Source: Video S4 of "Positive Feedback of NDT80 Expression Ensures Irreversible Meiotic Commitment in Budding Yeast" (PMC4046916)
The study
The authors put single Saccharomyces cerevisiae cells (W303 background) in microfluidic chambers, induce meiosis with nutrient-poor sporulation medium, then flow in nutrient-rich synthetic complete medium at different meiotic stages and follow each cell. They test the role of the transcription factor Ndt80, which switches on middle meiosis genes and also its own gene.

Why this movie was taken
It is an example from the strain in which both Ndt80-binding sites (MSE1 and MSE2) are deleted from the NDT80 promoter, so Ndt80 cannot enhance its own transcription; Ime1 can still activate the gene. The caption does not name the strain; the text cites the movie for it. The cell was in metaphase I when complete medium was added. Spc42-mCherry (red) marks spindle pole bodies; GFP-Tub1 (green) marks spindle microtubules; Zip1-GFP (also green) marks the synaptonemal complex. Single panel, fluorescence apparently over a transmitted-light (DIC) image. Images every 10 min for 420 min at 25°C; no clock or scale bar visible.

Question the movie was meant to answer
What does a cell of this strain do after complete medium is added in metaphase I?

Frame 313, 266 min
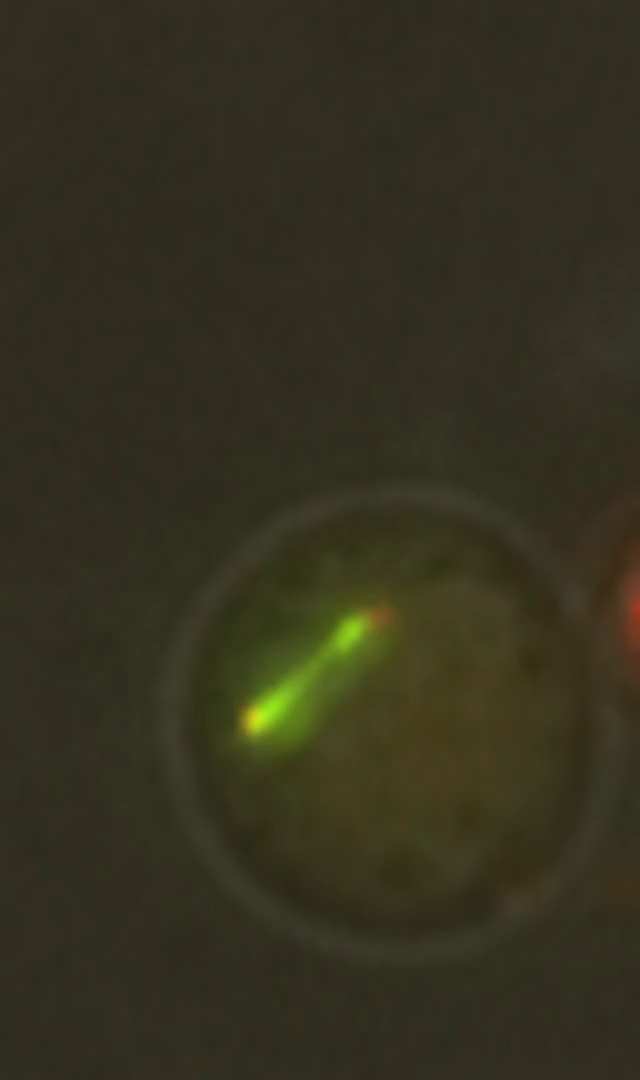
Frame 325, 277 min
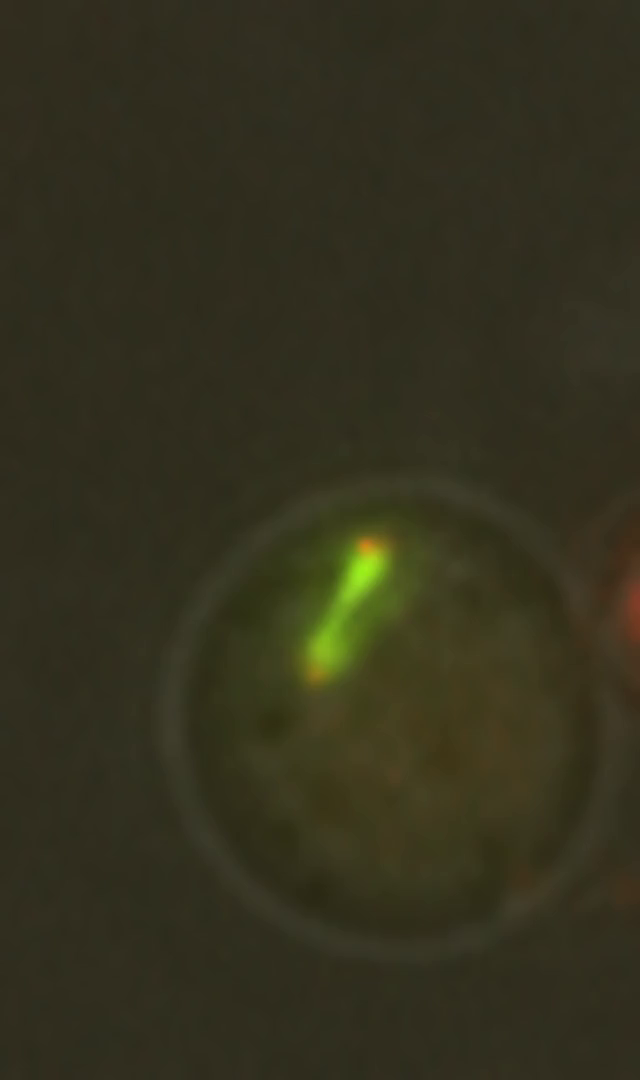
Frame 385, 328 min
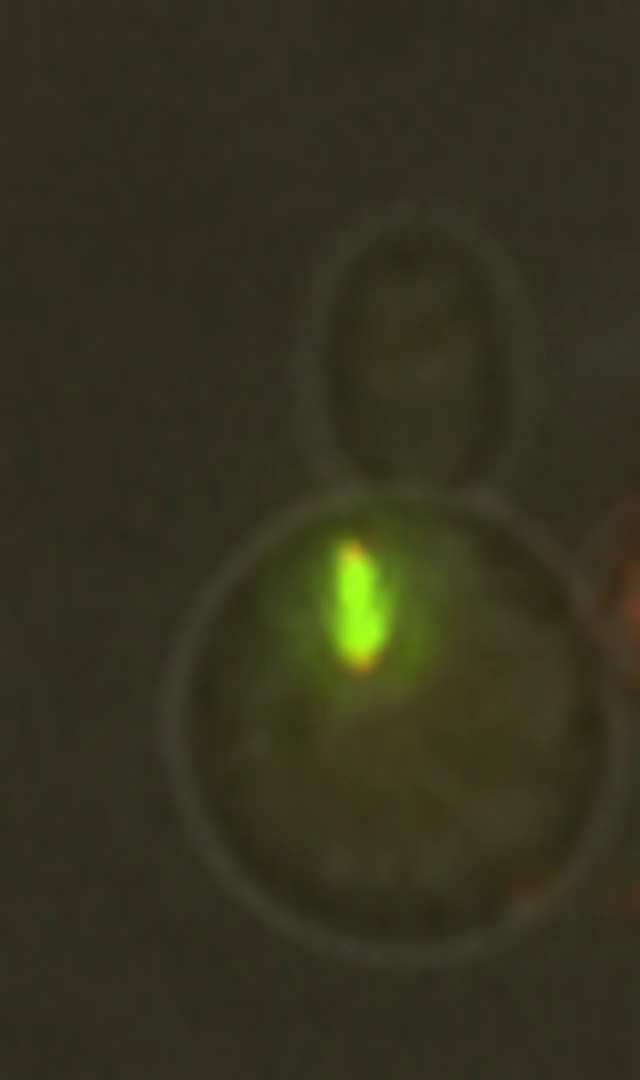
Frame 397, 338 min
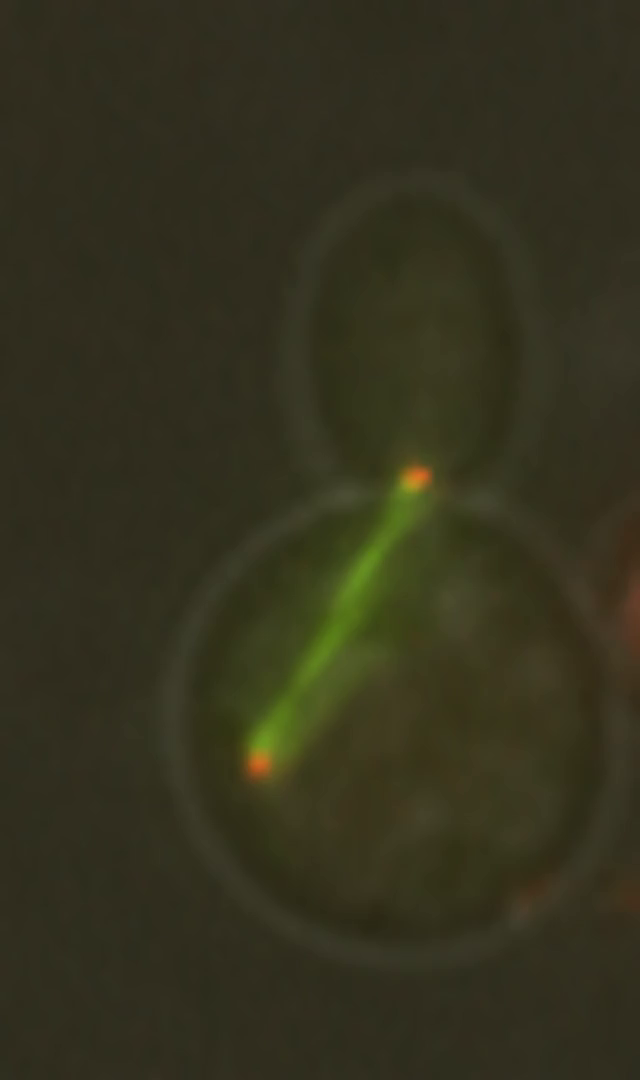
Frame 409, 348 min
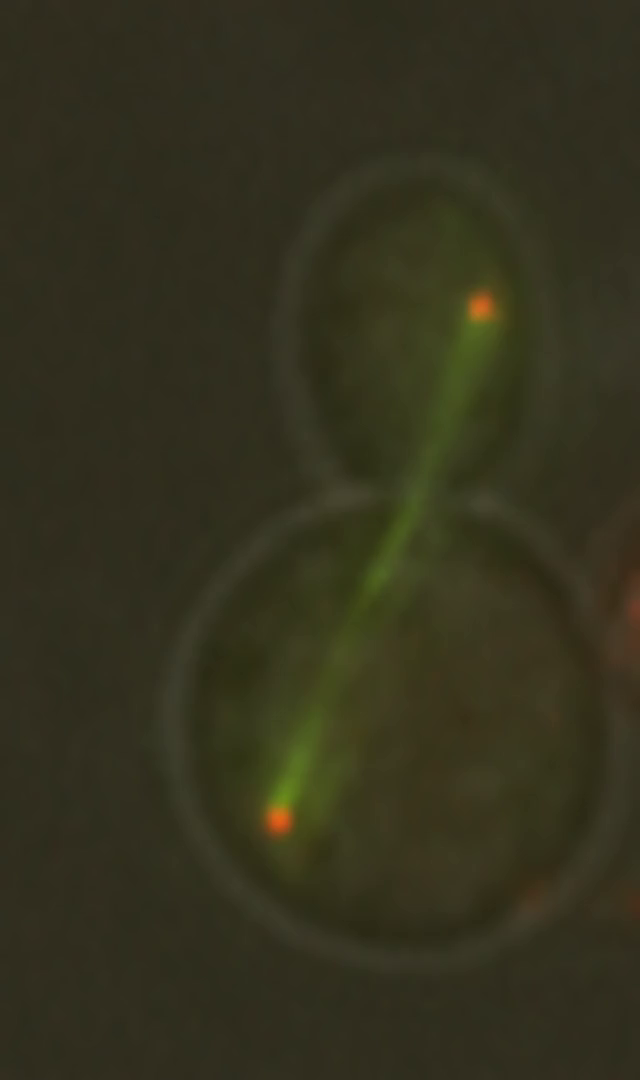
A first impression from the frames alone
The old meiotic spindle shortens and thickens as the cell buds, perhaps changing from homolog to sister attachment. Seen: for hours the spindle is a rod or thin-waisted dumbbell about 0.25-0.4 of the cell width long. At about 288 min it becomes a short, dense bar, about 0.2-0.25 of the cell width. It stays so in five successive images with both Spc42-mCherry poles fairly sharp, so tilt is a poor explanation, and GFP-Tub1 signal rises before anaphase. Known: bivalents and sister pairs differ in length and in the way kinetochores are linked, and spindle length depends on chromosome tension and motor balance. Inference: the shortening could mark monopolar sister kinetochores becoming bioriented, a resynapsing of tension on a mitotic plan, or only a change in kinesin-5/kinesin-8 activity and tubulin supply. No dismantling is seen, so the remodelling may occur within a standing spindle, although loss and rebuilding inside one 10 min gap is possible.

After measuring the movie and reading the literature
Meiotic spindle shortens and thickens before budding
In one yeast cell that abandoned the first meiotic division and returned to budding, the spindle it had held for over two hours became about a quarter shorter and evenly filled just before the bud appeared, and its microtubule signal rose clearly about 20 minutes later.

No movie here marks centromeres or gives 3D length, and only S4 shows the whole event, so the cause cannot be tested. What follows is one clear cell of three that bud.

In S4 the cell should have divided meiotically but budded. Between f174 and f330 its metaphase I spindle is a rod or thin-waisted dumbbell averaging 133 px (range 108-164). From f342 to f390, five images in a row, it is a filled bar of 92-109 px. No five-image window in the earlier stretch averages below 127, and the thin waist disappears at the same moment. The first reader's observation is real. One argument for it fails: the movies are maximum projections, so sharp poles do not exclude tilt. Persistence at several angles, the filled waist and extra signal argue against tilt without excluding it. The short length is also not new to this cell, which measured 76-117 px at f114-162.

The measurement adds an order of events. GFP hardly changes at the shortening (83 to 90, within the earlier range of 72-98) and rises clearly two images later, to 114-128 despite clipping. The bud appears one image after the shortening. More tubulin is therefore an unlikely trigger (inference); projection and clipping prevent a true polymer count.

The other movies give mixed support. In S3, a different strain already past meiosis I, the left spindle shortens sharply just before the bud by both measures. The right shortens by half-maximum only, its absolute-threshold average being unchanged. Both later brighten and partly re-lengthen. S1 buds and divides without shortening at all; its spindle starts short, brightens, thickens and lengthens. In S2, which finishes meiosis, no bar is seen by eye.

For the mechanism, S3's homologues should already have separated, so a homologue-to-sister switch may not be needed for shortening; that rests on one clear spindle. In S4 the switch remains possible, since more kinetochore attachments shorten mitotic spindles (PMC10634821). Collapse and rebuilding within the 10 min gap also remains possible. A changed force balance as budding begins is my preferred account, at about 45%.

The paper prints the change without stating it: Figure 6A shows thin spindles to 100 min and short fat ones at 160 and 190 min, and Figure 4C shows the S3 case. The text read reports fates, not later spindle length. What is left as new is a timed description from one cell. Several cells of this strain with 3D pole distances, marked centromeres and one-minute images would settle it.

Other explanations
(1) Homologue-to-sister reattachment (about 20%). For: more kinetochore-microtubule attachments shorten mitotic metaphase spindles, reduced cohesion lengthens them (PMC10634821). Against: S3 shortens, at least on the left, when homologues should already have separated (inference), so this switch is not always needed. No centromere is marked in any movie; re-replication in such cells leaves other chromosome causes open.
(2) Collapse and rebuilding inside one 10 min gap (about 15%). For: the gap is unseen. Against: signal 83 then 90, bar near the former position.
(3) Tilt or projection (about 12%). For: maximum projections; length varies widely before (108-164). Against: five successive images at in-plane angles of 49-94 degrees, filled waist, later signal rise.
(4) Tubulin supply alone (about 5%). Against: clear signal rise follows the shortening, and S1 brightens without shortening.
(5) Display, bleaching or focus (about 3%). Against: background 45-46 and cytoplasm steady; clipping would not shorten the bar.

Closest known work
Nearest opened: PMC10634821: mitotic metaphase spindles get shorter with more kinetochore attachments and longer with fewer. Same force logic; it has no meiosis-to-mitosis switch. It cites Nannas 2014, PMC4263447, which could not be opened.
PMC4046916 (source, opened): pictures of the change, no statement of it.
PMC13228207 (opened): anaphase spindle length in meiosis depends strongly on tubulin supply, in mitosis weakly; does not follow one spindle through a switch.
PMC3525924 (opened, passages only): premature microtubule-kinetochore contact makes meiosis I mitosis-like; no spindle shortening in the passages found.
PMC10109492 (not opened, abstract only): slippage from meiotic checkpoint arrest.
The authors' earlier return-to-mitosis paper was searched for and not found.
Left as new: only the timed description, in one cell, of a held metaphase I spindle shortening before bud emergence and brightening afterwards.

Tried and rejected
Automatic length and waist in S2: waist values near 1 throughout and total signals on another scale, so only the visual look in a check is used. Automatic pole finding failed for end-on spindles (f7-114), so length rests on the green profile. In S3 the two spindles were split by clustering; where they lie close or look like three blobs (f414, f474-498) single values are unreliable. 'Both poles sharp, so not tilted' was rejected because of maximum projection. The first draft's claim that both S3 spindles show a cell-wide cue was narrowed, since the right one fails the absolute threshold.

